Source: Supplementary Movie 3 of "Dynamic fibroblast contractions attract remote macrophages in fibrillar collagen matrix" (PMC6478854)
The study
The authors culture primary mouse bone marrow-derived macrophages (treated with LPS) with mouse lung myofibroblasts, which contract collagen, on collagen gels. They track cells and gel-surface marker beads to test whether and how macrophages respond to myofibroblasts sharing the same matrix.

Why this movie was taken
It allows macrophage movement to be compared with movement of the matrix beside each cell. Myofibroblasts were seeded sparsely on a gel about 250 µm thick (2 mg/ml collagen) carrying 2 µm beads at its surface; macrophages were added at about 10 per myofibroblast. Single panel, phase contrast, no fluorescent marker. Images every 5 min over 8 h; no clock is printed. Scale bar 100 µm. Overlaid lines are tracks: green lines lie on cells and, by inference, orange numbered lines follow nearby beads (the movie description does not define the colours). No label says which cell, if any, in view is the myofibroblast.

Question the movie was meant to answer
How do the path and speed of each macrophage compare with those of the beads next to it?

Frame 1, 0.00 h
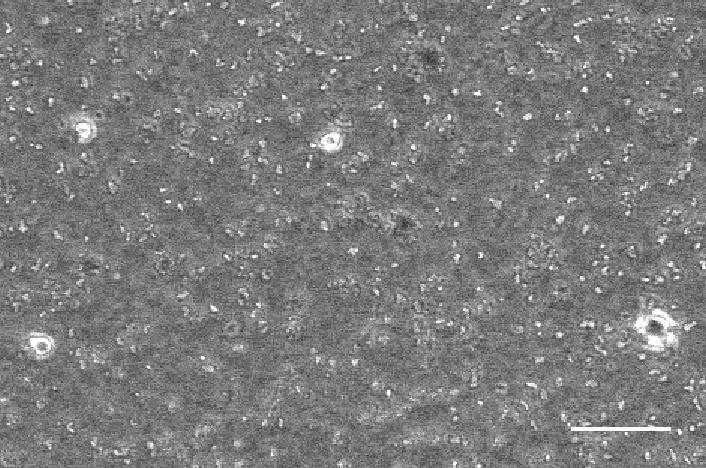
Four cells sit far apart, roughly 200 µm or more, on a soft collagen network, so at this point each can sense the others only through secreted factors or through the matrix. Fibrillar collagen transmits force well: in other work, contractile myofibroblasts pull on fibres through integrins and actomyosin, aligning and displacing collagen hundreds of micrometres away. Macrophages, here LPS-treated, can crawl by extending actin-driven protrusions, gripping the substrate and retracting the rear; they may also follow chemical gradients.

The 2 µm beads scattered between the cells report how the gel surface moves. If a macrophage is passively carried by contracting collagen, it should share the path and speed of adjacent beads; if it migrates, it should move relative to them. Even active migration would not by itself say whether the cue is mechanical or chemical.

For now, three cells are compact, rounded and phase-bright with no obvious protrusions, as expected of cells that are weakly spread; they are probably macrophages. The fourth is larger, with a ragged bright border around a dark centre, and could be a myofibroblast, but also a macrophage or a small cluster. The beads show no obvious crowding toward any cell, though one frame cannot reveal whether the gel is already under tension.

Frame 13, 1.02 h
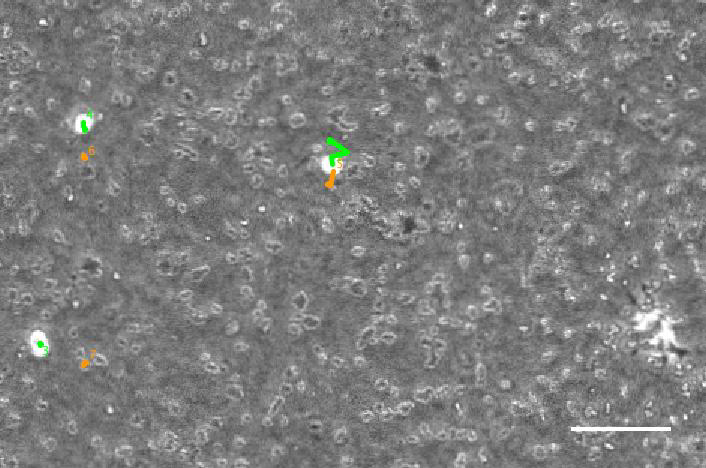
The large ragged cell has begun pulling the collagen toward itself, which strengthens the case for a myofibroblast. The gel is still until about 0.34 h. From 0.43 h, beads within roughly 160 µm of this cell converge on it from every side in view, by about 5-6 µm at 0.77 h and 8-10 µm by 1.02 h (about 0.25 µm/min), probably through actomyosin pulling on integrin-bound fibres. The pull fades to a few micrometres at 250-350 µm and to nothing detectable beyond about 450 µm. Thin dark processes now radiate from the cell, although a focus shift around 0.85 h also changed contrast; the convergence began before that shift.

The central cell, probably a macrophage, starts crawling in the same few minutes, and the gel is not carrying it. It moved roughly 20 µm within 10 minutes, then doubled back and turned, ending about 23 µm from its start, while the gel around it shifted only about 2 µm. The first step pointed broadly toward the ragged cell but the reversal did not, so the path looks exploratory, and the shared onset may be coincidence.

By 1.02 h the bead beside it has shifted about 15 µm toward the macrophage. The surrounding gel does not share this step, so the track has probably jumped onto the cell edge, though local pulling is possible. The other two compact cells barely moved.

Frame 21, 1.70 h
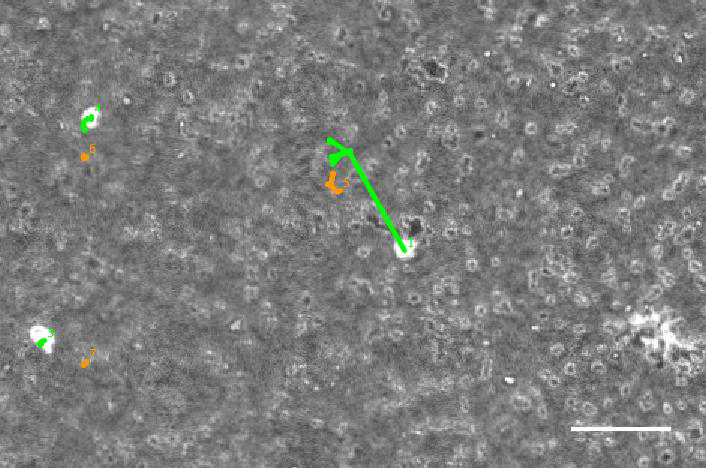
The central macrophage has switched from local exploration to a fast, directed run that the surrounding gel does not share. It first retraced its route over a few tens of micrometres, paused at its earlier turning point until about 1.53 h, then covered about 28 µm by 1.62 h and nearly 80 µm in the next 5 minutes. The run cuts its distance to the large ragged cell by roughly 90 µm, although it points about 30° to one side. Nearby beads moved by no more than about 10 µm, so gel transport cannot explain it. About 16 µm/min is very fast for adhesive macrophage crawling; the still-rounded cell may be migrating amoeboid-style with weak adhesion, or partly rolling or drifting after losing its grip.

The run starts about an hour after the ragged cell began to pull. That cell now branches and sends a bright tapered process away from the macrophage, as expected of a spreading myofibroblast. It has drawn collagen within 160 µm inward by another 4 µm or so, and the gel where the macrophage started has shifted only a few micrometres in all.

The adjacent bead's track returned to its start once the macrophage stepped away, so its earlier shift was probably a tracking jump. The upper compact cell crept about 9 µm past a stationary bead, and the lower one mainly changed shape.

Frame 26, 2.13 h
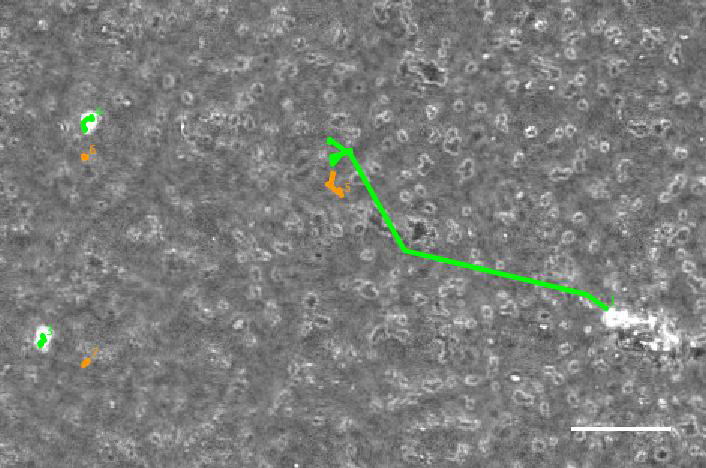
The central macrophage has reached the large ragged cell, after a run the gel around it did not share. It turned toward that cell and covered roughly 190 µm in about 10 minutes (17-21 µm/min), then slowed to about 2-5 µm/min before visibly touching it. By 2.13 h it abuts the ragged border and looks less round, perhaps because it is gripping cell processes or remodelled fibres. Such an approach suggests guidance, mechanical or chemical. The speed and rounded shape still allow weakly attached drift that ended when processes caught the cell, although the other two compact cells stayed in place.

Meanwhile the ragged cell keeps contracting the gel. The tracked bead at the macrophage's starting point and a few surface features along its route shifted about 5-7 µm, roughly toward the ragged cell, and the inward movement has begun to reach collagen 350-450 µm away, by about 3 µm. This pull is more than 25-fold too small to carry the macrophage, but it means the macrophage ran across collagen that was already being strained.

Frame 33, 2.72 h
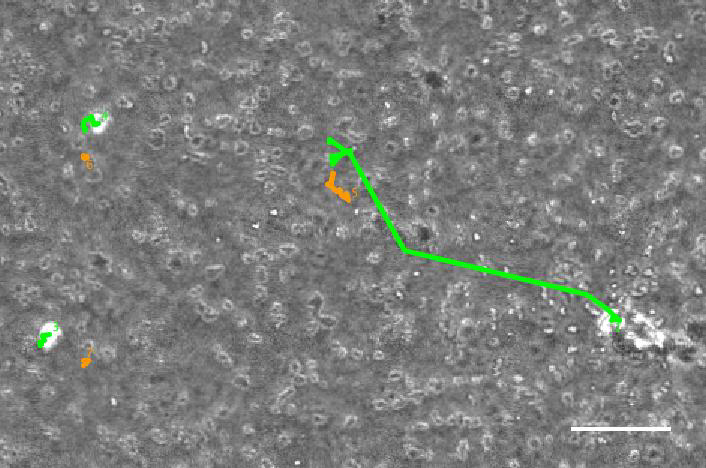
The central macrophage has stopped its run and stays beside the large ragged cell, its body remaining within about 10 µm for half an hour. The roughly 15 µm its track gains by 2.21 h is probably re-centring on the body. The bright bridge that joined the two at 2.13 h breaks into scattered puncta by 2.21 h, so thin processes or gathered fibres may now be all that links them. Stopping at contact fits capture or adhesion, though weakly attached drift that ended there is still possible.

The contraction spreads outward. The bead at the macrophage's starting point and a dark surface feature along its route each shift some 7-9 µm, roughly toward the ragged cell (about 0.2-0.3 µm/min, against 17-21 µm/min during the run). Collagen 350-450 µm away moves in by about 5 µm, while the gel closest to the cell hardly advances further. This is the pattern expected if a myofibroblast has taken up the slack nearby and strains collagen ever farther out. From 2.38 h, bright puncta multiply around the paired cells, perhaps beads brought into focus as the surface deforms locally; scattered ones elsewhere suggest focus drift contributes.

The two distant compact cells edge about 6-8 µm toward the ragged cell's side, slightly more than their beads (about 3 µm), too little to establish directed migration.

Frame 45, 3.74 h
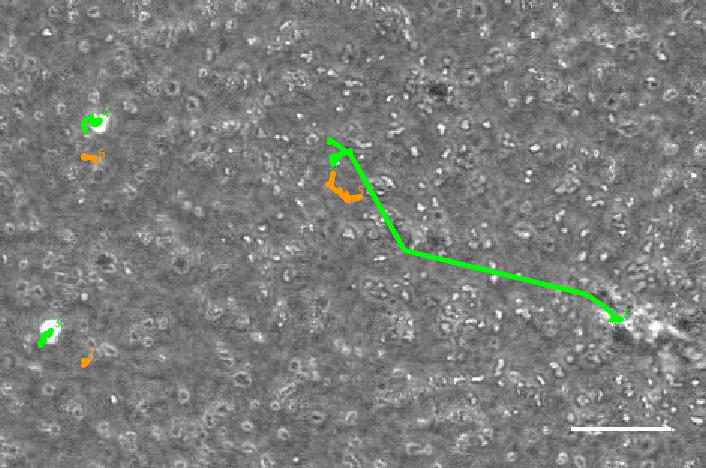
The macrophage and the large ragged cell stay together while the collagen around them keeps creeping in their direction. The macrophage's track ends within about 5 µm of where it was an hour ago, but its bright rounded outline has faded into the neighbour's border. That would fit flattening and firmer adhesion, though the two cells can no longer be separated reliably. The large cell keeps a tapered process pointing away from the macrophage, consistent with a polarised, spreading myofibroblast. From about 3 h a short dark band edged by a bright line also appears on the macrophage's approach side; it could be a process, or a fold of strained collagen.

The bead at the macrophage's starting point and two dark surface features move another 10-12 µm, broadly toward the pair. At about 0.2 µm/min this probably reflects sustained actomyosin contraction, and collagen 250-450 µm away now moves more than the gel beside the cell. Sharply focused beads extend farther from the pair, suggesting surface deformation, tilt or focus drift.

The two distant compact cells move only 2-4 µm. The upper cell's bead shifts about 9 µm, so its small earlier lead over that bead no longer supports directed migration.

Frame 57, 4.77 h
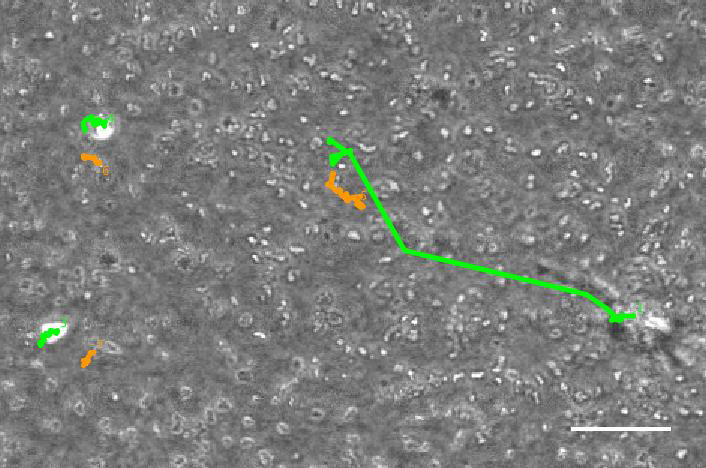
A thin curved band runs out from the joined pair, back along the macrophage's approach route, while dark processes persist on the opposite side. The band is already about 40 µm long by 4.2 h and is most distinct at about 4.2-4.6 h; it does not lengthen steadily and has begun to lose contrast by 4.77 h. It lies where the short dark band appeared an hour earlier, so one structure may be changing contrast as focus or surface height shifts. A second process of the large cell would give it a bipolar, spindle shape that fits a myofibroblast spreading along collagen, but the band could equally belong to the merged macrophage or be a strained fold of gel.

The macrophage's track steps about 15 µm deeper into the pair between 4.26 and 4.43 h, then stops. With its outline lost, this may be real movement over its neighbour or re-centring.

The gel now creeps more slowly: dark surface features shift only about 4 µm toward the pair's side, under 0.1 µm/min, and the collagen closest to the pair hardly at all. The distant compact cells shift similarly, as expected if the matrix carries them. Larger steps by the tracked beads, roughly 8-10 µm, are abrupt and may partly be tracking jumps.

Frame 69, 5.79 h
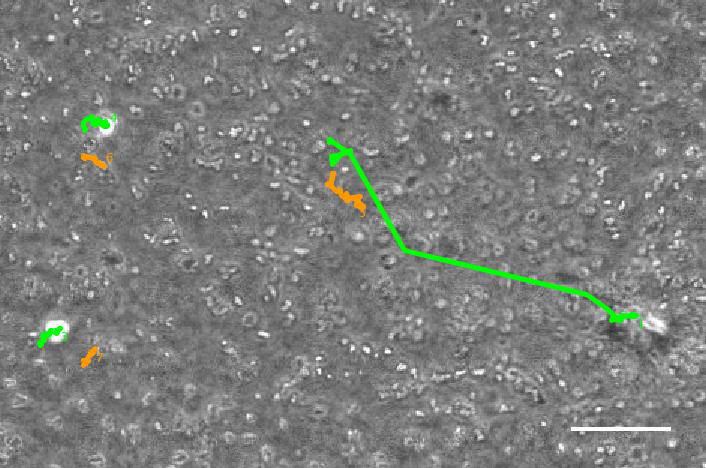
The pair has settled into a quiet state: the macrophage stays against its partner, and its track gains only about 4 µm in an hour. Such retention fits stable adhesion to the large cell or to the collagen it has gathered, though the macrophage still has no outline of its own.

The large cell does not become visibly bipolar. The thin band on the approach side loses its clear outline by about 5.28 h, and the dark processes opposite shrink into a diffuse shadow by 5.45 h. Both may have retracted, or left focus as the surface deformed, so neither change can be read as a shape change with confidence.

The collagen creeps on at about the pace of the previous hour. Dark surface features, tracked beads and the two distant compact cells all shift about 3-6 µm, under 0.1 µm/min, while the gel closest to the pair barely moves. These cells therefore show no clear migration relative to their matrix. Contraction near the pair may be close to balance with gel resistance while more distant collagen is still being drawn in.

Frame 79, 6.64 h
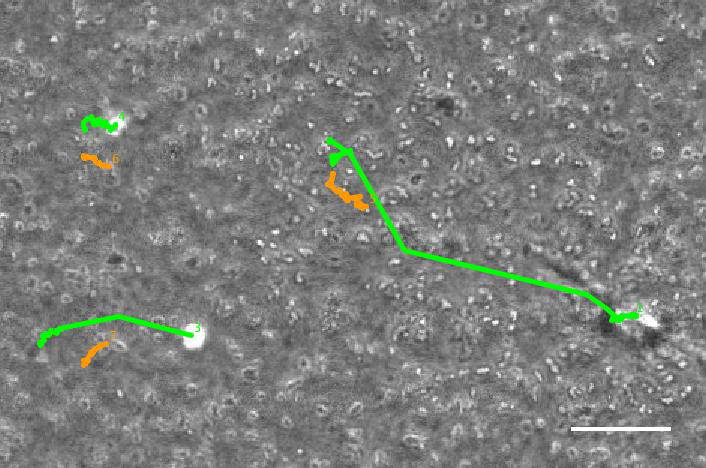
A second compact cell, the lower distant one and probably a macrophage, has broken into a fast run that its matrix does not share. Nearly still until 6.38 h, it covers about 58 µm in the next 5 minutes (roughly 12 µm/min) and another 76 µm by 6.64 h. Its neighbouring bead shifts only about 10 µm over the whole interval, with no matching jump, so gel transport cannot explain the run. The two legs veer to opposite sides, but the net path lies within a few degrees of the line to the pair, still some 450 µm away. A second run in that direction favours guidance, mechanical or chemical, though the rounded shape still permits weakly attached drift.

The upper cell moves about 10 µm, scarcely more than its bead and the creeping surface (5-6 µm). The first macrophage stays with its partner, where a dark process reappears on the approach side from 6.21 h as focus shifts; its earlier disappearance may therefore have been focus loss, not retraction.

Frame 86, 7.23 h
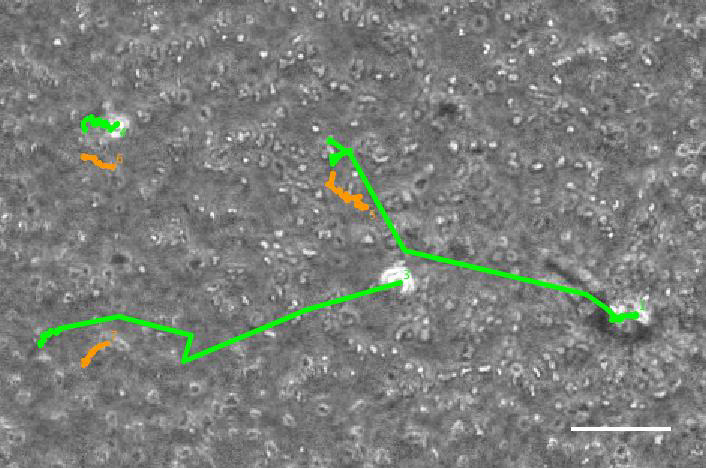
The second macrophage keeps heading toward the pair in bursts, and the matrix does not carry it. It first steps about 26 µm sideways and slightly back by 6.81 h, then covers about 130 µm by 6.98 h (at least 13 µm/min). It pauses for 5 minutes, runs another 90 µm or so at roughly 18 µm/min, and stops by 7.23 h, about 240 µm from the pair. Tracked beads and dark surface features shift no more than about 5 µm.

The detour and pauses suggest a cell repeatedly reorienting and regripping, and they argue against uniform drift. Intermittent detachment and rolling remain possible, particularly because both runners go broadly the same way and stay rounded. The macrophage stops within about 30 µm of the first macrophage's turning point, perhaps by chance or because of a local matrix feature. Its outline then roughens, but the pair's texture changes too, so focus may contribute as much as spreading.

The upper cell and its bead shift only 2-3 µm; the first macrophage remains with its partner.

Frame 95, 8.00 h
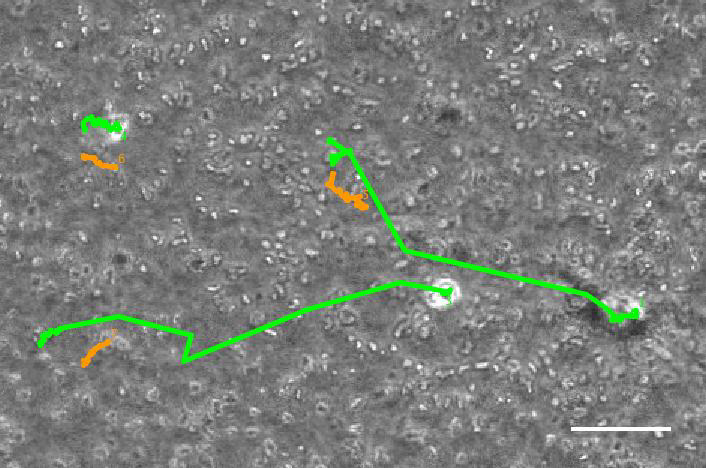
The second macrophage makes one more burst toward the pair and then stalls, while the gel stays nearly still. It covers about 47 µm within 5 minutes (roughly 9 µm/min), within a few degrees of the line to the pair, then holds for 40 minutes some 190 µm short. Its rounded body changes outline at 7.40 h and briefly elongates at 7.74 h, recovering each time, which suggests a live, weakly spread cell probing or shifting its grip, although a change in its height above the focal plane could contribute. The roughening I noted at 7.23 h did not develop into spreading. The first macrophage's track stays within the pair, but the large cell's bright elongated body is no longer distinct from about 7.3 h, so the partners cannot be told apart.

Over 8 h the two runners travelled about 355 and 415 µm net, mostly in bursts of 9-21 µm/min, whereas tracked beads crept only some 35-45 µm (under 0.1 µm/min). The upper cell also moved about 36 µm. It made a small move of its own, about 10 µm past a still bead before 1.5 h, and from then on followed its bead closely in distance and direction, as expected of a largely carried cell. Matrix transport therefore cannot explain either run. Active guided migration is the likeliest explanation, but the movie does not identify the cue, nor does it show why the third cell never ran.

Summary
A large, ragged cell, probably a myofibroblast, shares a collagen gel with three rounded cells, probably macrophages. From about 0.43 h it pulls the gel inward from every side in view, first within about 160 µm, later out to 450 µm and beyond. The gel nearest it has nearly stopped by about 3 h, and creep farther out slows after about 4 h. Actomyosin contraction is the likely motor.

The central macrophage explored locally from about 0.43 h, ran from about 1.5 h and reached the large cell by 2.13 h. Its track stayed there to the end, though its outline merged with its partner's. A second macrophage, nearly still until 6.38 h, ran in bursts broadly toward the pair, with one sideways detour. It stalled from about 7.3 h, about 190 µm short. The third cell mostly crept along with its matrix.

Active, guided migration over a contracting gel is the likeliest reading. Mechanical and chemical cues remain possible, and weakly attached drift is not fully excluded.

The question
The two runners did not share the path or speed of their beads. They travelled about 355 and 415 µm net, in bursts of about 9–21 µm/min, while tracked beads moved some 35–45 µm over 8 h, under 0.1 µm/min. The frames at 2.13, 6.64 and 8.00 h show this best. The third cell moved about 36 µm; after a small early move of its own it matched its bead, so it serves as a largely carried control. The movie answers the comparison clearly for these cells: matrix transport cannot explain the runs. It is only three cells, each with one tracked bead near its start, and 5-minute sampling gives minimum burst speeds. The movie does not identify the cue.

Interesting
First, both runners stay rounded and alternate long rests with bursts faster than typical adhesive macrophage crawling. This could be low-adhesion, amoeboid migration, which other macrophages use in low-density, porous matrices [PMC6167950], or partly rolling; I am moderately confident it is not ordinary crawling. In the study's co-culture movie without added flow, macrophages converge on a contracting cell from all sides, which argues against uniform drift there. Imaging every few seconds with labelled actin, plus integrin or ROCK inhibition and dead-cell controls, would test it.

Second, contraction came first: the gel was pulled for about an hour before the first run, yet had shifted only a few micrometres where that macrophage set off. The second runner left hours later and the third never ran. Ongoing displacement rate alone therefore seems a poor trigger; accumulated strain, a diffusing signal or differing cell readiness could matter. Confidence is low, from three cells. The study's needle movie shows several macrophages moving toward collagen pulled without myofibroblasts, so deformation may be enough. Repeating the co-culture with contraction blocked, or with chemokine receptors blocked, would separate the cues here.

Third, the displacement field converges on the region of the large cell, and movement reaches distant collagen later than near collagen. Uniform drift cannot produce this, so the pull is transmitted over several hundred micrometres. The vectors do not all meet exactly at the cell, so unseen cells or uneven fibres may contribute. Confidence is high for convergence, moderate for one source; laser-ablating the large cell while mapping all beads would test it.

